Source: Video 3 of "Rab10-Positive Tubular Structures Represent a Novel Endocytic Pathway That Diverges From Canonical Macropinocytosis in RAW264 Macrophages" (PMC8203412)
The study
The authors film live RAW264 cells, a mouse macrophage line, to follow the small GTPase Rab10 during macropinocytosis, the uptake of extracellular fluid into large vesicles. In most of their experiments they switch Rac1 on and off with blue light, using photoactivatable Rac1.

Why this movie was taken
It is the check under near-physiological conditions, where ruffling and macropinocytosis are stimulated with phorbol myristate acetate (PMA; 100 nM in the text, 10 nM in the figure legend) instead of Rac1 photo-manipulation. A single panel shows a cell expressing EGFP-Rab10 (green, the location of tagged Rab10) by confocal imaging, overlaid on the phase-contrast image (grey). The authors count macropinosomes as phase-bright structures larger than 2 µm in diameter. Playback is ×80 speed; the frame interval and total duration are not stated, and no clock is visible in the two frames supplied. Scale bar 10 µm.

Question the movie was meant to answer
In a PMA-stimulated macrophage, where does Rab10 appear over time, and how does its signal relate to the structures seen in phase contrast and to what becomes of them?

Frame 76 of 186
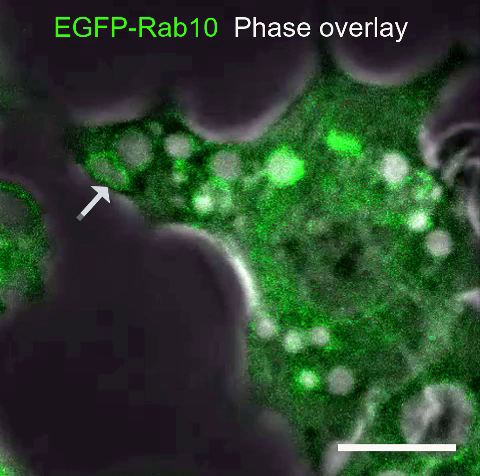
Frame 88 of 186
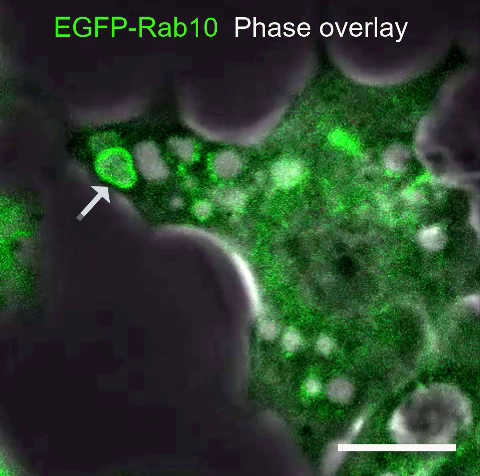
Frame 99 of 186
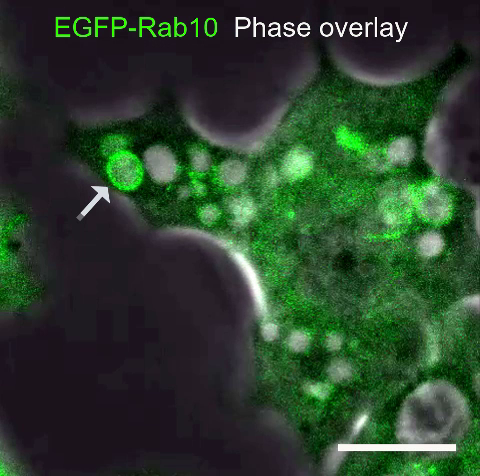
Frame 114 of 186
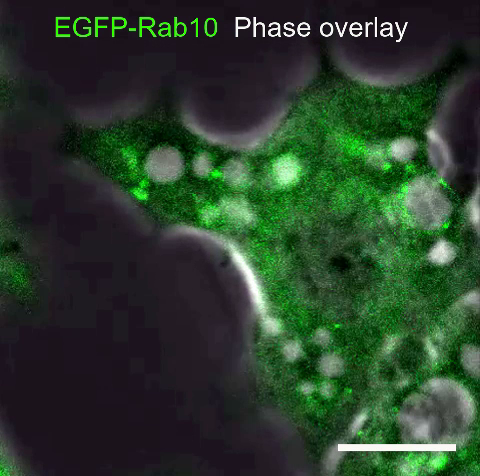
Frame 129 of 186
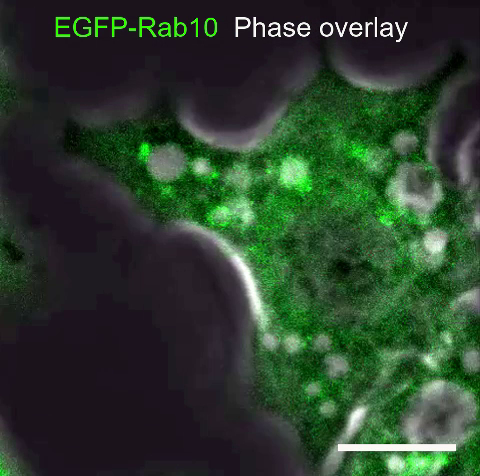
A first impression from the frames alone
Collapse runs through a linked pair: the arrowed macropinosome empties first, then its Rab10-positive companion sharpens into a teardrop and empties. Seen: by frame 85 a dim, diffusely Rab10-filled body touches the arrowed vacuole. When the arrowed vacuole collapses (frames 103-106), the companion becomes a clearer outlined triangle or teardrop joined to the branched tubules. It then loses its shape, and only patches remain by frame 114. The Rab10-poor vacuole beside them does not change. Inference: fluid or membrane from the first may pass through the bridge into the second before both disperse, so this would be serial drainage through a compound compartment, not one vesicle popping. The background explains neither the pairing nor the order. Alternatives: the companion is the grazed dome of the same compartment, or both share one opening to the medium.

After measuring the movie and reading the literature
Two touching fluid pockets collapse in sequence
In one filmed event, a large Rab10-coated fluid pocket at the edge of a macrophage collapses and, in the same snapshot, a dim neighbouring pocket becomes clearly outlined and joined to it by a neck, then disappears in its turn.

What cannot be tested comes first: this is one confocal plane with no fluid tracer and no bleaching, so whether fluid or membrane passes between the two pockets is untested.

Macrophages form cup-like pockets at their margin. Some seal into macropinosomes; others, coated with Rab10, collapse into tubules. The source paper uses this movie for the second fate under PMA. The reader asked whether the arrowed collapse runs through a linked pair.

The pair is there, in the one PMA event filmed. The file holds 50 acquired images, so the event rests on about five. A faint disc sits above the arrowed vacuole from frame 80 and has no rim until frame 99. At frame 103, as the arrowed lumen shrinks, the disc shows a green rim (117 against 63 at its centre) and a thin neck to the arrowed body. At frame 110 it is a teardrop continuous with branched tubules; at 114 only patches remain. Its green excess runs 23k, 37k, 60k, 50k, 25k while the arrowed part falls from 118k to 67k by 106. The earlier image-to-image variation is 8-9k, so the first of these steps is weak and the second stronger. Phase contrast agrees in direction: the arrowed object loses about 23k, the companion gains about 10k. The Rab10-poor neighbour does not change, and no whole-field focus jump is detectable.

The form recurs in Video 2, under PA-Rac1: a dim ring becomes a bright outlined oval attached by its tip, then a tubule. There, however, the large partner's lumen had already stopped shrinking and it outlasted the companion. In a second Video 2 pair the small member went first. The strict order therefore holds in 1 of 3 scored pairs, and no pair could be scored in the four other movies opened.

The best explanation is a single two-lobed, probably unclosed, premacropinosome folding up lobe by lobe, with one lobe first grazed by the confocal plane (about 0.5). FM4-64 shows that tubule-bearing Rab10 compartments are open to the medium under PA-Rac1; this was not tested under PMA. Against it, the companion's phase centroid hardly moves and its phase brightness rises. Independent neighbours (0.25) and serial drainage (0.2) remain.

Figure 2 shows this event and the joined profile under one arrow, but omits frames 91-106 and does not comment. Figure S1A shows an unremarked small ring outlasting the arrowed one without brightening. The nearest known paper is the source itself. What is new is a small detail of a published collapse, seen once in full.

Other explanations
(a) Serial drainage of fluid and/or membrane from the arrowed lobe into the companion: 0.2. For: companion phase and green rise as the arrowed lobe loses about two thirds of its phase integral. Against: the gain (+10k) is under half the loss (-23k); one image step; phase integral is not volume; no tracer; in Video 2 the companion brightens while the large lumen is no longer shrinking, and the other pair runs in reverse.
(b) Two separate neighbours that each collapse on their own, with optical overlap at the neck: 0.25. For: single premacropinosomes also gain Rab10 before collapse (Figure S1B); touching compartments are common in clusters; order varies between pairs. Against: neck and continuous teardrop at 103-110.
(c) Whole-field focus jump or encoding artefact: about 0.05. Against: flat sharpness and step size, unchanged neighbour. A local tilt or movement of the lobe tip in z is not excluded and is part of the leading explanation.

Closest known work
Nearest, opened: PMC8203412 (source). Same event: Rab10-positive unclosed cups collapse into tubules. What is left as new is only that, in this event, two joined lobes collapse one after the other and the second sharpens as the first shrinks. PMC9630563 (opened in passages; review): resolution of closed macropinosomes by ion and water efflux to the cytosol, with tubulation; no hand-over in the passages seen. Not opened, search-result openings only: PMC9203271 (ASOR-driven shrinkage), PMC8355319 (macropinosomes form by collision of adjacent ruffles), PMC8980073 (fusion of early with late macropinosomes in Dictyostelium).

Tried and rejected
Frames as independent samples (rejected: 50 real images). Splice or global focus jump (rejected: flat sharpness and step size). A fixed order (rejected: 1 of 3 pairs). An 8-px sideways shift of the companion at collapse, stated in my first draft, came from hand-placed centres; phase centroids move about 2 px, so it is withdrawn. Using total green as proof of membrane transfer (rejected: it varies 15% between images before collapse). Clusters in Videos 6, 7 and 15 were too crowded or coarse to score; the fading in the last Video 15 crops is general. Not run: z-stack, tracer, bleaching (impossible here), and variation of the dividing line. Searches in checks showed no report of serial emptying in the titles and abstract openings returned.

